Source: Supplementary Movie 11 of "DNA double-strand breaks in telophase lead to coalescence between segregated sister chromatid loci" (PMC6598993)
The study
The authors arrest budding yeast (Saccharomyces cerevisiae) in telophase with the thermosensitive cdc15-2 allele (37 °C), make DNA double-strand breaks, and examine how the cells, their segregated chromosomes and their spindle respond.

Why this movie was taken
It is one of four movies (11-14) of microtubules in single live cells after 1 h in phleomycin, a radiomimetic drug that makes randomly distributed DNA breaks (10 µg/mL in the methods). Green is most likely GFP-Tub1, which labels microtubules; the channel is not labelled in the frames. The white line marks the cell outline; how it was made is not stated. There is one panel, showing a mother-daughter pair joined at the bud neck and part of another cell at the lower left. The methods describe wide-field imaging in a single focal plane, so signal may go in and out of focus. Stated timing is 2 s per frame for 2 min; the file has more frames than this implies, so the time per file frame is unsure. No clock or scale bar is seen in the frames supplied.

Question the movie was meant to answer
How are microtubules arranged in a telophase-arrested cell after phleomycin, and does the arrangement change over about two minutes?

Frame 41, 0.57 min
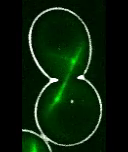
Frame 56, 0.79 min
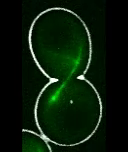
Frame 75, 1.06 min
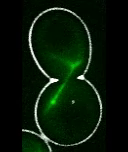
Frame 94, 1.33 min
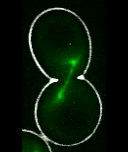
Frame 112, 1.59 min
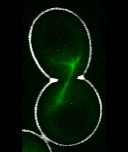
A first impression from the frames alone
The length change may be a conical swivel about the neck, not sliding. Seen: judged by eye on the sheets, the pole separation along the cell axis varies only modestly, by roughly a fifth in total. The sideways separation roughly doubles toward 0.97 min and then halves by 1.33 min. The apparent lengthening and shortening therefore come mainly from the sideways component. Inference: a spindle of fixed length, leaning at a fixed angle and swivelling about the neck axis, would do this as its sideways part turns into and out of the focal plane. Pure sliding should change both components in proportion. The true length would then be at least the 0.97 min maximum, and the later short values would be projections. The diffuse lower pole at 1.43-1.59 min, when the sideways component is smallest, fits. The sharp poles at 0.57 min with a similar lean fit less well. This geometric test could also help in deciding whether spindles classed as 'short' after damage are really short.

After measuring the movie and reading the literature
Damaged yeast spindle changes length, not just tilt
In one DNA-damaged yeast cell held late in mitosis, the spindle shortened by about a fifth while both its ends stayed in focus, so it probably changed length and lean within the picture plane rather than swivelling out of it at a fixed length.

First, what cannot be tested: the movie is one focal plane of one cell, so true 3D length is not measurable, and there is no mock-treated tubulin movie. Focus is the best available proxy for depth.

The question is whether this late-mitosis spindle, in a cell with broken DNA, changes length or turns out of focus like a fixed rod swivelling on a cone through the bud neck.

I collapsed the file to about 62 distinct images and tracked both poles. The first reader's eye was partly right: sideways separation varies more than axial (CV 0.19 against 0.067). But it rises 1.4-fold rather than doubling, and the axial part runs from 29 to 39 px, supplying about half of the variance in squared length. The episode has phases: axial extension with the sideways part flat; an in-plane turn at nearly constant length; then both parts falling together between 0.97 and 1.29 min (axial down about 20%). A fixed-angle cone keeps axial length constant. Strict proportional scaling is too narrow an alternative, since a spindle can change length and lean at once.

To make a 44.9 px spindle look about 35 px long, its poles must lie 25-30 px apart in depth. A wide-field optics model then blurs at least one end to roughly twice its width with most of its peak lost. In 7 of 7 images at frames 84-98 both ends stay sharp. The measurement can see defocus: in 6 of 6 images at frames 100-112 the lower pole widens to 6.9-8.9 px. That blur, which the reader took as support, comes after the shortening and matches about 10 px of depth in the model, worth 1-2 px of length.

Evidence against my reading: the shaft near the neck widens when the spindle looks short (rho 0.72, p 0.04), which I attribute to bending or splaying without proof; and the idea that one pole stays still depends on the start frame, so I do not use it.

Movie 13, the one other movie with a measurable spindle, changes mainly along its axis (r = 0.94); Movies 12 and 14 lack one.

The paper reports shortened, 'rather dynamic' spindles, a pole pair closing from 6.0 to 4.4 um in 15 s, and a model with astral forces, but in what I read no length trace or tilt test for this cell. What remains is ordinary: a probable length change of about a fifth, with in-plane leaning, seen once. Its cause is untested, and so is whether undamaged arrested cells do the same. The swivel reading is about 5% likely.

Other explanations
1. Fixed-length conical swivel about the neck (the reader's reading): about 5%. For: lateral varies more than axial; the shaft crosses the neck within 3 px (64.5-67.4); over frames 69-91 both poles do move inward (3.9 and 7.2 px), as a swivel would also give. Against: both ends sharp in 7 of 7 short images; axial varies 29-39 px.
2. Rigid rod pivoting about the upper pole into depth: about 3%. For: from frames 72-76 to 91 the upper pole hardly moves. Against: the lower pole is 4.7 px wide at frame 91 with about 30 px of depth needed.
3. Real shortening plus moderate tilt supplying a quarter or more of it: about 10%. For: lower-pole blur at frames 100-115. Against: that blur follows the shortening; 10 px of depth corrects 35.3 px only to 36.7.
4. Tracking or bleaching artefact: about 2%. Jitter 0.6 px; three smoothing scales agree.
5. Bending: does not explain it alone; maximum transverse offset about 2 px against an 8-11 px change.

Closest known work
PMC6598993 (source, opened): nearest; same damaged telophase cells, population shortening, and fast pole approach in another cell (Fig. 5c). Left over here: only the length-and-lean description of this one spindle.
PMC3983083 (opened in passages): budding-yeast poles and astral microtubules tracked in maximum projections; z not measured and 2D error discussed. Differs: undamaged cells; astral microtubules pivot about poles, not a spindle about the neck.
PMC12604858 (opened in passages): cites the source for 'anaphase regression and sister loci coalescence'; no swivel in the passages returned.
PMC5584168 (abstract only, not opened): She1 and metaphase spindle stability; related only in theme.
Searches on 3D spindle length and tilt returned no matching yeast study in that listing.

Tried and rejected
'One pole stays still while the other approaches' was dropped as evidence: from frame 72 to 91 the upper pole moves 0.2 px, but starting at frames 64-69 it moves 1.1-4.7 px. Three cell axes give the same verdict. Scanning projection axes found no constant component (lowest SD 2.0 px against 0.6 px jitter). A wide-window width was corrupted by cytoplasmic microtubules (12-21 px) and replaced; even the narrow window gives odd upper-end values of 5.6-8.7 px at frames 72-75, when the spindle is long. Lower-pole positions in frames 110 and 112 first landed mid-shaft (false 31 px) and were corrected. Pole-width correlations with required depth are not significant: upper rho -0.17, lower 0.17 (frames 33-98), -0.25 and 0.37 (33-112, p 0.13).

